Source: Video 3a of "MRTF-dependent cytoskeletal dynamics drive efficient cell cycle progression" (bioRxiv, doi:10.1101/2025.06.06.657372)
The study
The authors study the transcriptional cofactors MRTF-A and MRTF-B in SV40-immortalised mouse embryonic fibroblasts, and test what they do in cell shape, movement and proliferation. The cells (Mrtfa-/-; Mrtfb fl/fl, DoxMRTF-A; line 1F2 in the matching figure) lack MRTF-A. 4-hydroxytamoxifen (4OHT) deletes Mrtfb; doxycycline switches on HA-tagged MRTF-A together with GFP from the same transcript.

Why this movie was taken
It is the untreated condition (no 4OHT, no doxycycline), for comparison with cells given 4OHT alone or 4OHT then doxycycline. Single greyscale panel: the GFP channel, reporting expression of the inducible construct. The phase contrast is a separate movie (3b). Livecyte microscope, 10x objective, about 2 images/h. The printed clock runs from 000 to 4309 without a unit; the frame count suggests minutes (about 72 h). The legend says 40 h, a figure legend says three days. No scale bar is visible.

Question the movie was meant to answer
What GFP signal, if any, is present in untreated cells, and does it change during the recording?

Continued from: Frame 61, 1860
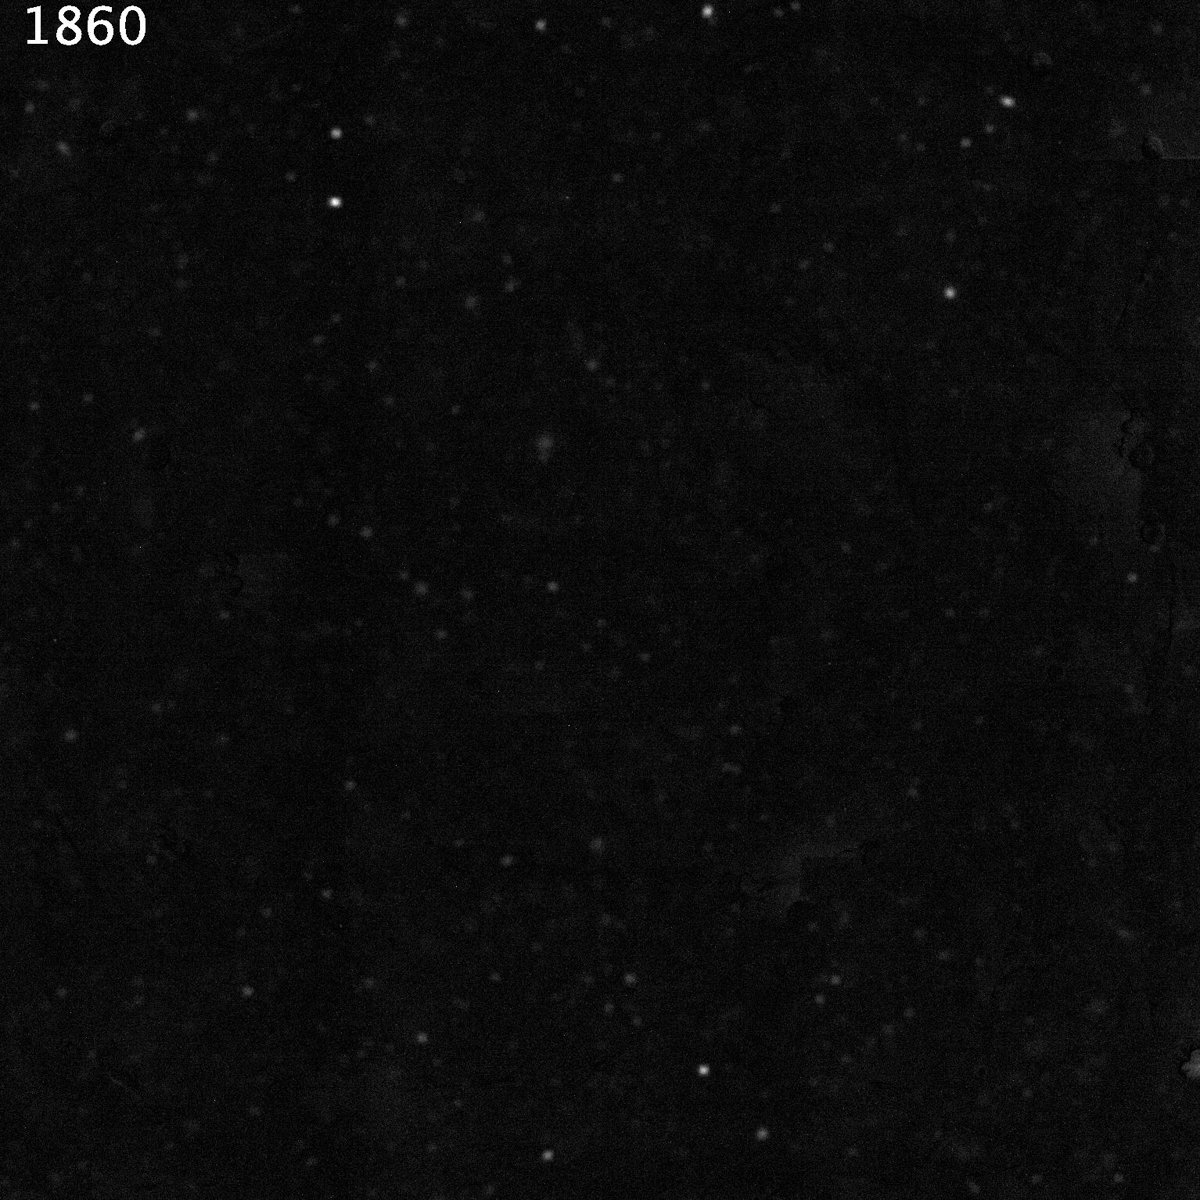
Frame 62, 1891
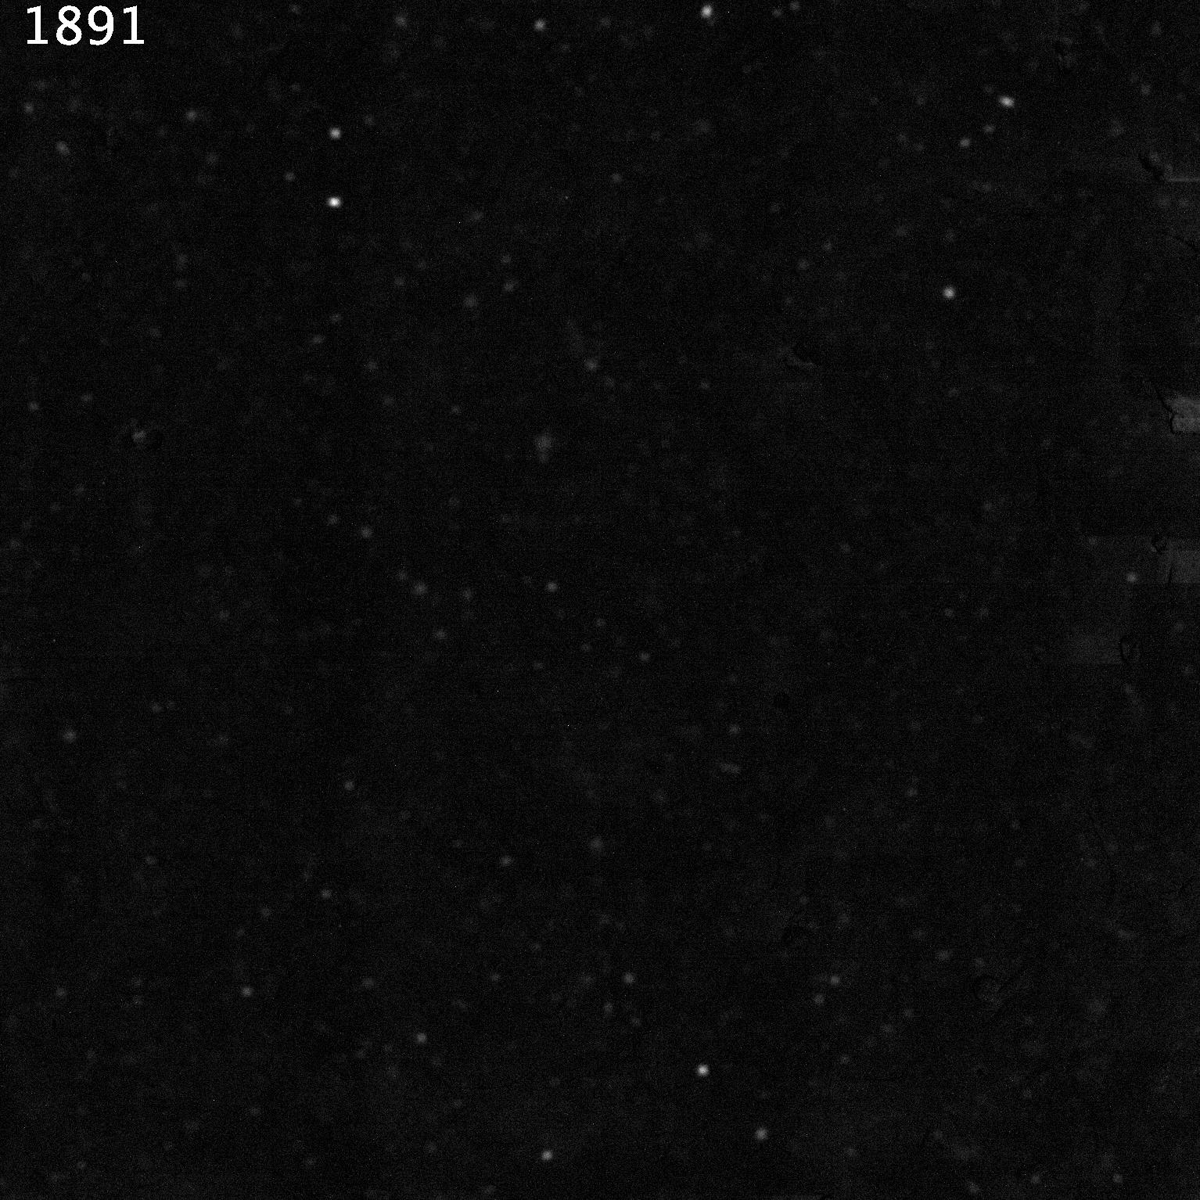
The fibroblasts still keep the inducible construct silent at about 31.5 hours: no cell body fills with GFP. Near the field edge, a level bright streak has shifted together with the dark body it touches, and phase contrast shows that this smooth round cell has become elongated and two-lobed, as in early division. The glow thus follows a cell whose shape is changing fast, and ends in straight borders outside it, so it is probably processing and not GFP.

The pale area beside the touching group has gone, but the group has probably not respread. Phase contrast shows refractile, irregular cells at nearly the same height, now against the border, where the new bright block and forked dark outline lie. The cells therefore seem to have moved outward, carrying the false glow with them. The fixed spots stay put; as a shared imaging pattern they are unaffected by what the cells do.

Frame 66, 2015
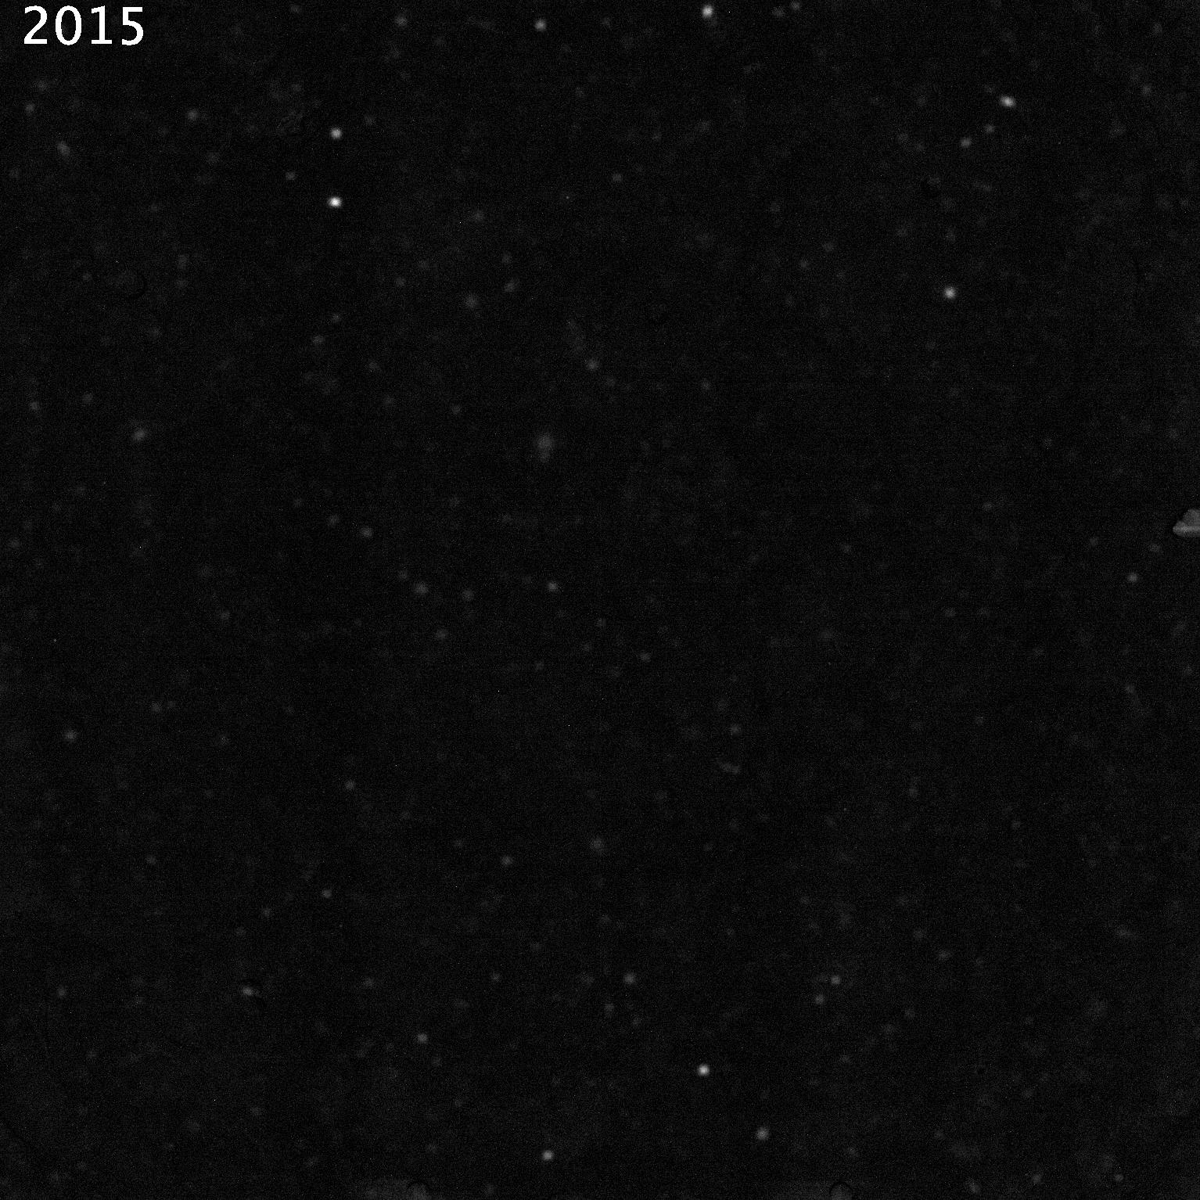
The fibroblasts still keep the inducible construct silent at about 33.5 hours: no cell body well inside the field fills with GFP. A corner patch lasts about an hour, too briefly for stable GFP unless its cell left.

One border signal looks more like an expressing cell, because it fills a rounded outline at first and a larger, lobed one half an hour later. Phase contrast shows a rounded cell cut off by the border that becomes two-lobed, so the outline is real and probably a division. The signal appears too abruptly for a promoter switching on, and rounded cells farther inside stay dark at the same stage, so refraction and processing at the border remain the better explanation. A rare expressing cell entering the field cannot be excluded from these images alone.

Near a fixed bright spot, an unlabelled ring becomes irregular, then a small dark body slightly displaced, over about an hour and a half. Phase contrast resolves this as one round cell splitting into a pair, followed by compact, still refractile daughter material.

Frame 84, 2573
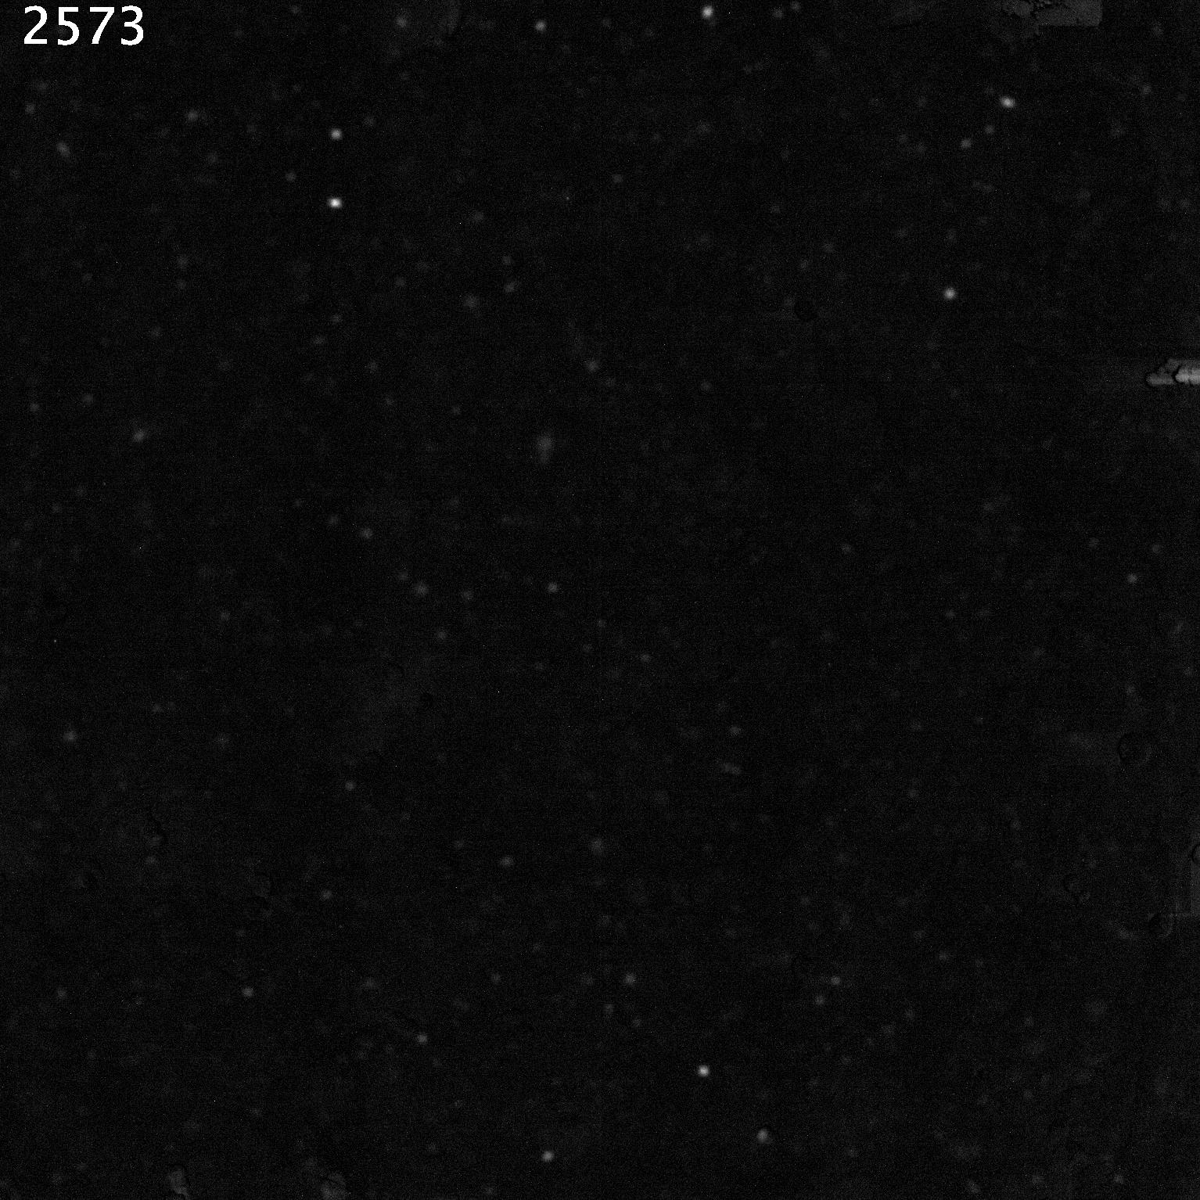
The fibroblasts still keep the inducible construct silent at about 43 hours, and the culture fills in. Phase contrast shows the count rising from roughly 230 to 370 cells over this interval, with at least 38 round cells splitting into pairs, so proliferation without MRTF-A is brisk. Rounded bodies were sparse for several hours, about ten at a time, and now number about thirty; more cells are probably in mitosis together, with some dying or detached bodies among them. The dark outlines in this channel follow the same fall and recovery.

No cell body inside the field fills with GFP. The lobed border signal was gone within an hour and a half and no bright cell moved inward, which makes leak less likely. A new glow on that border runs as level bands through dark scalloped outlines, which phase contrast shows to be a few refractile rounded bodies, and a faint haze reaches past them. GFP held inside a cell would not spread this way, so processing fits better.

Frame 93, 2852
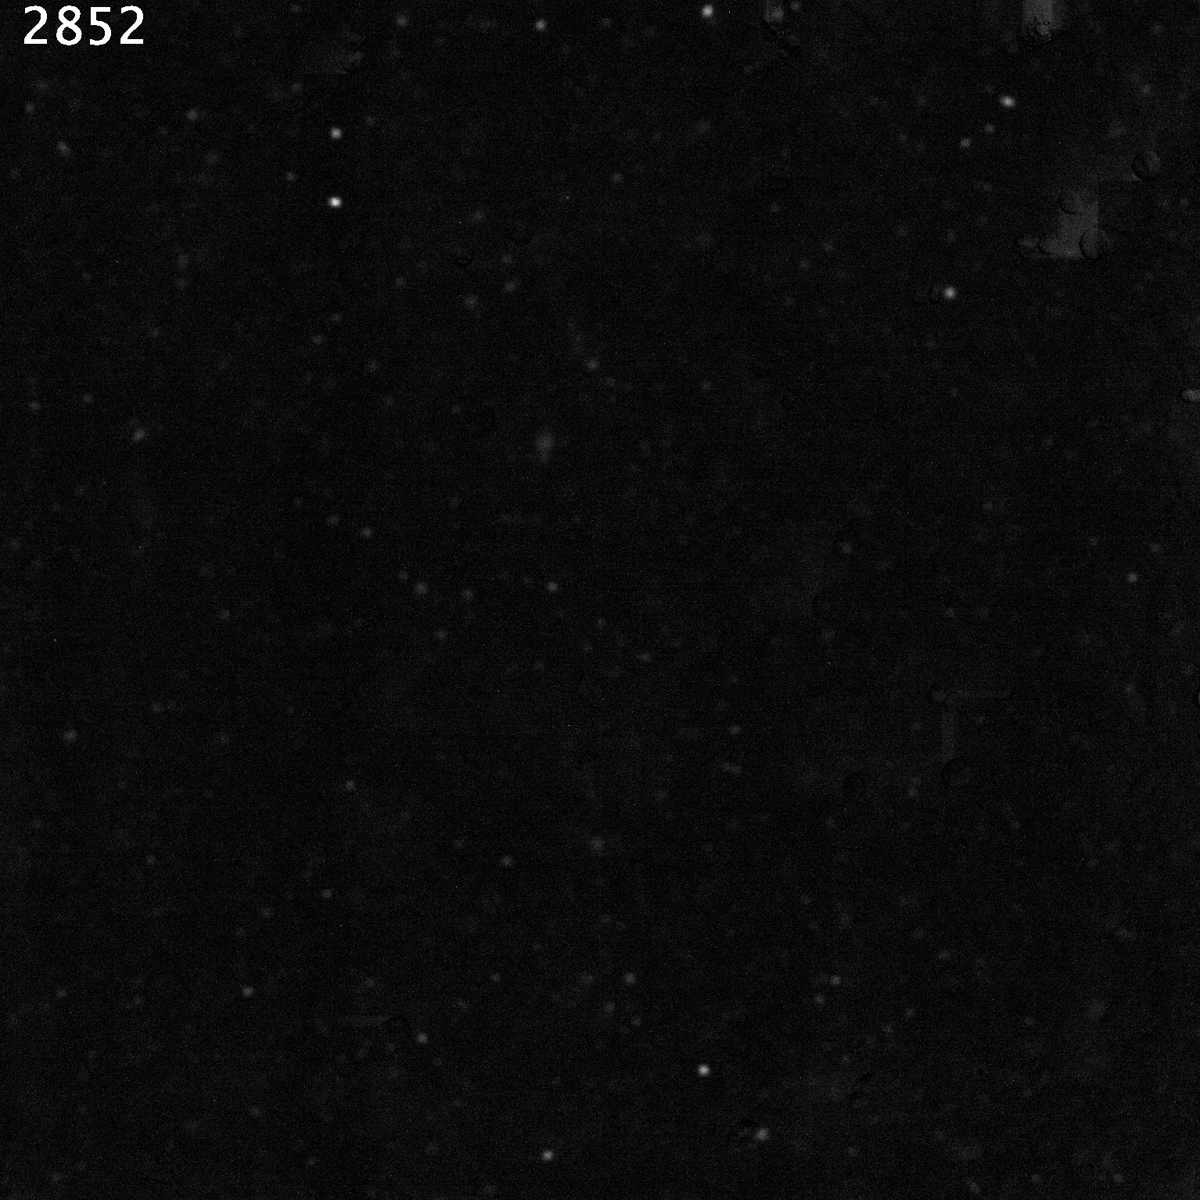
The fibroblasts still keep the inducible construct silent at about 47.5 hours: no cell body well inside the field fills with GFP. The glow at the field border lasted through the whole interval, shifting slightly and shrinking to a small outlined body without moving inward. Phase contrast shows a lobed, refractile clump at that place throughout, which does not respread, so it is probably dying or loosely attached cells. Persistence of the glow thus matches persistence of a refractile body. A leaky cell cut off by the border is possible, but similar glows beside short-lived mitotic cells favour processing.

More dark outlines are visible than at the last time point, but phase contrast shows no rise in rounded bodies, about 25 to 30 at both times. The change is therefore in how clearly they show, not in mitosis or death. Divisions continue, at least 21 in this interval. The new pale patch fills the space between four rounded bodies; that space is largely bare of cells, so the patch cannot be GFP inside one. One of the four is a smooth round cell, probably in mitosis.

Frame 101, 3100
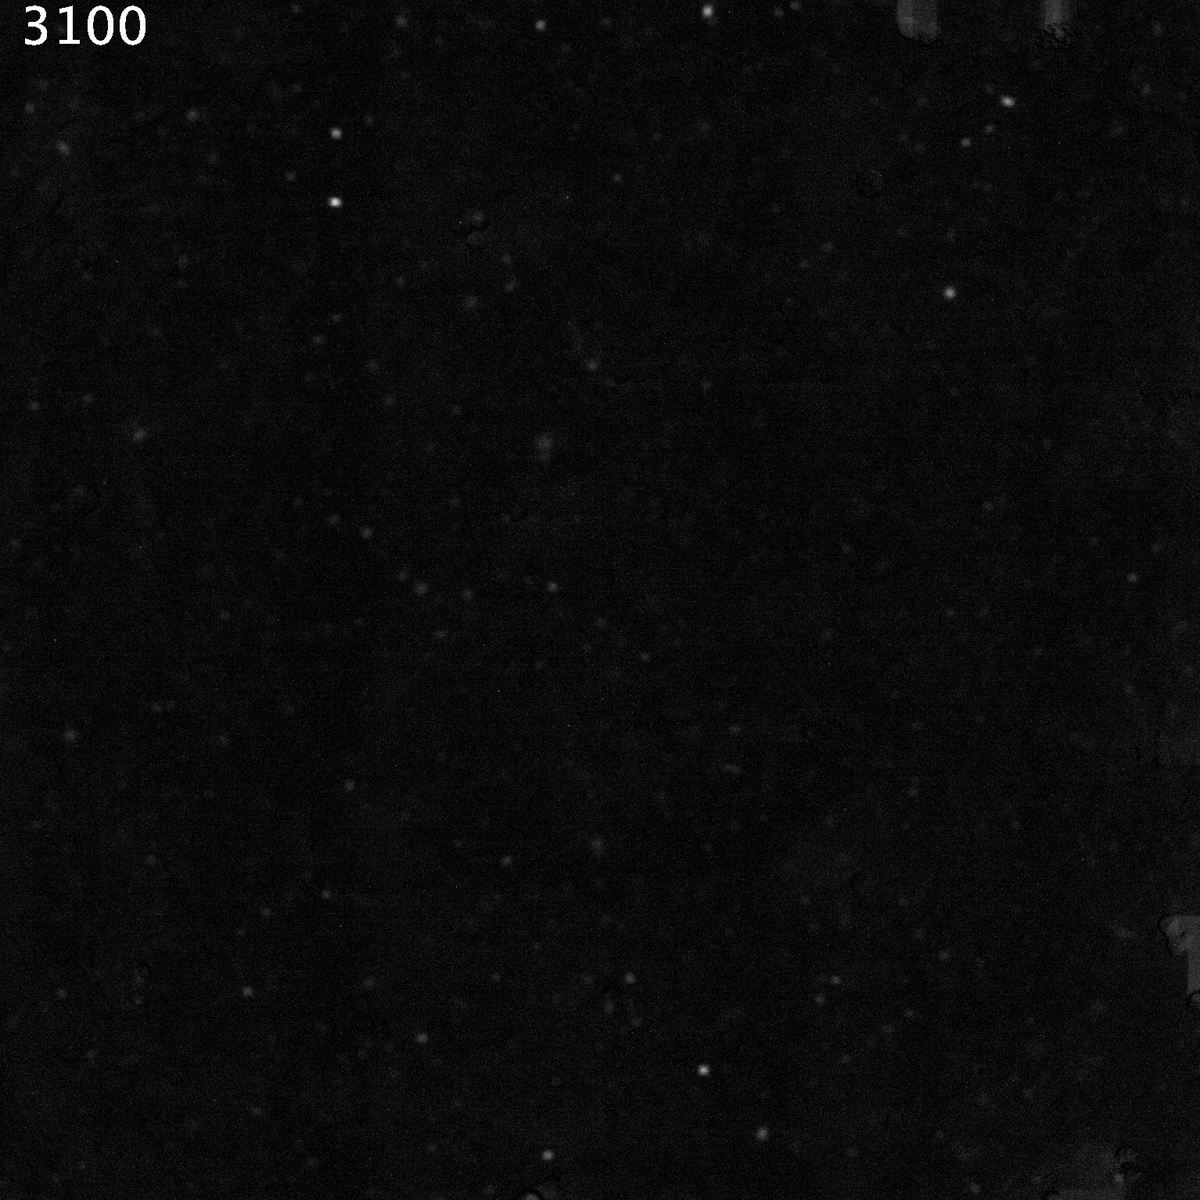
The fibroblasts still keep the inducible construct silent at about 51.5 hours: no cell body inside the field fills with GFP. The small border body now looks less likely to be a leaky cell. Its glow stretched into a level streak, was largely lost within an hour although outlines remained, and flared briefly before vanishing, too erratic for a promoter and stable GFP. Another border glow recurs as an upright column above a dark clump, which phase contrast shows as a persistent refractile clump, again tying the glow to refracting cells.

Dark outlines inside the field are fewer and fainter, but phase contrast still shows 20 to 30 rounded bodies, and cells continue to split into pairs. The population, over 400 cells, is still proliferating as it nears confluence.

One dark clump lingers and changes shape through most of the interval. Phase contrast shows about three small refractile bodies staying together for over four hours without flattening. Normal mitosis ends far sooner here, so a dying, fragmenting cell or a failed division fits best.

